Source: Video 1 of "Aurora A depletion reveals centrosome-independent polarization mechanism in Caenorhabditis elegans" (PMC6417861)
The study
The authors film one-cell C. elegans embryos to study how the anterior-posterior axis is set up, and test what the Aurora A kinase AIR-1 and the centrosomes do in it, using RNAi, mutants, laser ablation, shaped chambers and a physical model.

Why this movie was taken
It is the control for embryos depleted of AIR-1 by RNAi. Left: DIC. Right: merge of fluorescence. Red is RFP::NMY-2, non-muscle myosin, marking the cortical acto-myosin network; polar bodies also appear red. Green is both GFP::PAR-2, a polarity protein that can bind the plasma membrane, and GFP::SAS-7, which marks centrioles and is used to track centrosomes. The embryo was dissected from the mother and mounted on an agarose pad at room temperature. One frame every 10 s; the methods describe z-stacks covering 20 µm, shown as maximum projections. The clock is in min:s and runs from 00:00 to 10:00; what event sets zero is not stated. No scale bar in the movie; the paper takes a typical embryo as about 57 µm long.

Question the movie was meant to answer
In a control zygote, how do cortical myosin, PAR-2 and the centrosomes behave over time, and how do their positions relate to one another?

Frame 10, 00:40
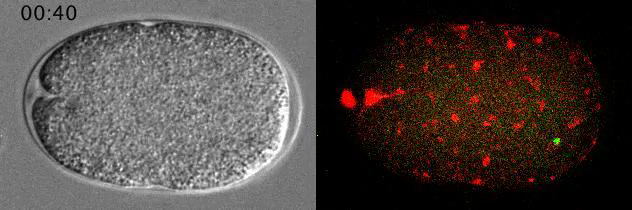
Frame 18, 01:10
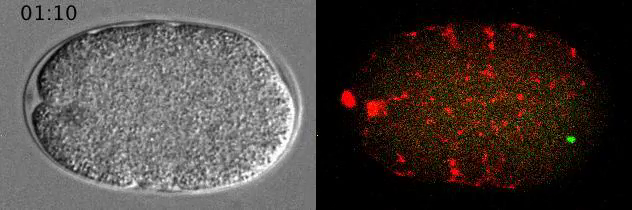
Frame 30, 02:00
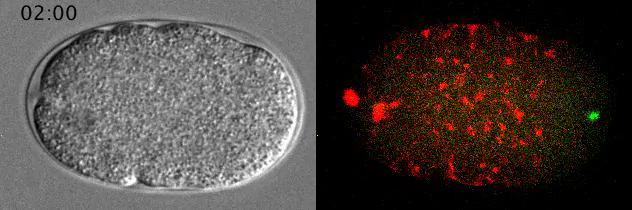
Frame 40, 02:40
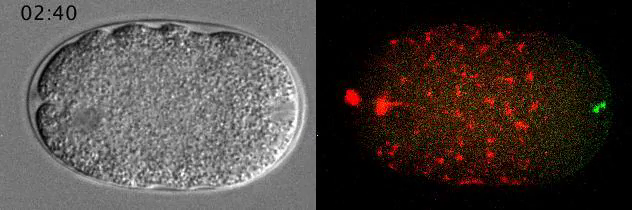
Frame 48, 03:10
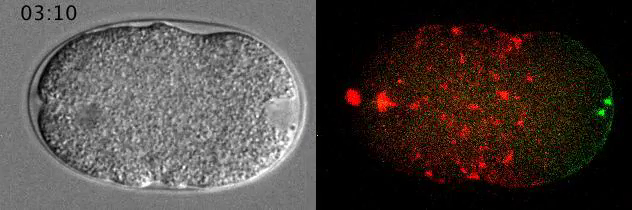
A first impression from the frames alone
Second polar body and centrosomes reverse transverse direction together, opposite to the imaged NMY-2 foci. Seen: from about 00:20 to 01:10-01:20 the second polar body slides roughly 4 µm toward the flank where the centrosomes lie, and the SAS-7 spot also shifts that way. Both then reverse. The centrosomes move back toward the axis and beyond it by 02:40, and the polar body drifts back slowly, about 6 µm by 07:30. The first polar body hardly moves, so this is motion of the cell inside its shell and not stage drift. The female pronucleus shifts about 2 µm in the same return direction. The notes record central NMY-2 foci slipping the opposite way in each phase: away from the centrosomes' flank until about 01:00, then toward it until about 05:10. Known: chiral cortical flow counter-rotates the two halves, and whole-cell rotation also occurs in this zygote. Inference: the simplest reading is rolling of the cell about its long axis, with a reversal near 01:10 when the posterior clears of myosin, if the polar body and centrosomes lie on the deeper side. Anterior-posterior counter-rotation or transverse cytoplasmic return flow are alternatives. The polar body gives a second marker that the notes did not use to judge the transverse slip. If rolling occurs, part of the centrosomes' lateral 'approach' to the pole is carriage and not active transport.

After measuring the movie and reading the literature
Polar body and myosin slide oppositely, reversing together
In the one normal worm egg that could be tested, a small cell remnant at the front end slides sideways and back while myosin patches further back slide the opposite way and turn within about ten seconds of it, but the patches twist faster towards the rear, so the egg is not simply rolling as one rigid body.

What could not be tested comes first: the movie is a projection, so the depth of the polar body is unknown, and there is no second unconfined control with myosin. Everything below is one control embryo of one. The one other testable movie, air-1(RNAi), does not repeat the opposition: polar body and foci start in the same direction and the foci never reverse.

In the control, the second polar body slides 4.6 um towards the centrosome's flank, turns at about 105 s, and travels some 6.4 um back. The first polar body moves only 0.6 and 1.3 um in the same directions, so drift is a minor part. Myosin foci of the middle and posterior go the opposite way in both phases and turn at about 95 s (r = -0.91 and -0.95 over 0-300 s). This is one shared reversal, and over the whole movie the correlation is no better than time-shifted comparisons.

Two parts of the first reading fail. The centrosome turns at 55 s, about 50 s before the polar body, and their velocities hardly correlate (r = 0.21), so the movie gives no support for rolling carrying it to the pole. Nor does the egg turn as a rigid body: transverse speed rises from 1.1 um/min near the anterior to 5.6 near the posterior in the second phase, and from about zero to -4.0 in the first. Shear fits better than rigid rolling for every pole position tried and with the last bin dropped, more weakly in the first phase.

The mechanism is untested. The second phase resembles the published chiral flow, in the same direction if the image is not mirrored. The opposite first phase remains unexplained. I had thought that it was flow spreading from the off-axis centrosome, but foci beyond the centrosome do not move outwards and the foci turn while it is still 4 um off the axis. Shear also does not predict the polar body's speed in the second phase, nor clearly in the first. Its tail pivots and the anterior notch reshapes, so local motion with coincidental timing is a serious rival, as is a far-side polar body with partial rotation in the second phase.

Late in the air-1(RNAi) movie foci again twist faster towards the posterior, but with opposite sign, which weakens any claim about handedness. The paper measures flow along the long axis only and calls the polar bodies immobile there; it does not report this motion. The finding is a real single case of a known kind of flow, with its early phase unexplained.

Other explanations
(1) Rigid rolling, PB2 on the deeper face, 5%. For: opposite signs within 10 s; PB2 lies 2-5 um inside the outline, so may be off-plane late. Against: foci 10 um from the pole hardly move; PB2 is faster than the foci in phase 1 at a small radius; no second, opposite peak in foci correlation maps (this would miss a face outside the stack); the centrosome turns 50 s before PB2.
(2) Partial rotation plus shear, PB2 on the far face, 20%. For: might give about the right PB2 travel in phase 2 (inference). Against: cannot give phase 1 speed. Not excluded in phase 2.
(3) Local anterior motion of PB2 (notch smoothing, pivoting tether) with coincidental timing, 30%. For: DIC notch remodelling and pivoting tail, failed shear extrapolation, no repeat in Video 2. Against: turning times 95 and 105 s, though a single event.
(4) Stage drift as main cause: excluded by PB1.
(5) Cytoplasmic return flow: weak; DIC granules move +1 to +2 um/min and do not reverse with PB2.
(6) Phase 1 flow radiating from the off-axis centrosome: tested, not supported.

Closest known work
Nearest: PMC4269833 (opened, passages): the zygotic cortex counter-rotates during polarization, posterior about -2.5 and anterior about +1 um/min, posterior counterclockwise seen from the posterior pole, 25 embryos. Same: axial gradient of transverse flow; phase 2 direction if unmirrored. Differs, and left as new: the earlier phase of opposite sign, and PB2 as a marker, in one embryo. It cites Schonegg et al. 2014 for whole-cell rotation during division (not opened).
PMC13630317 (opened, passages): lateral symmetry breaking, then centrosomes and smooth domain move to the nearest pole. Same: off-axis centrosome moving to a pole. Differs: chiral flow not modelled; no polar-body tracking in the passages.
PMC6803361 (opened, passages): rotational flow in compressed embryos at cytokinesis. Same: cortical rotation. Differs: later stage.
PMC7848089 (opened): only references matched.
PMC11194556 (abstract only): ring-driven whole-cell rotation; later stage.

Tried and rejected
Early flow radiating from the off-axis centrosome: no outward flow beyond it, and foci turn before it reaches the axis. Shell-cap registration as drift: contaminated by cell edge and PB1. A third reversal at 480-600 s: maps give only 0 to -2.5 um/min centrally with few foci. Unmasked anterior window: contaminated by the PB2 tail, redone masked. Shuffled frames give correlation peaks of mean 0.23, 95th percentile 0.49, so posterior tracking after about 240 s is weak; the a check posterior windows in phase 2 (0.26-0.38) fall below that.

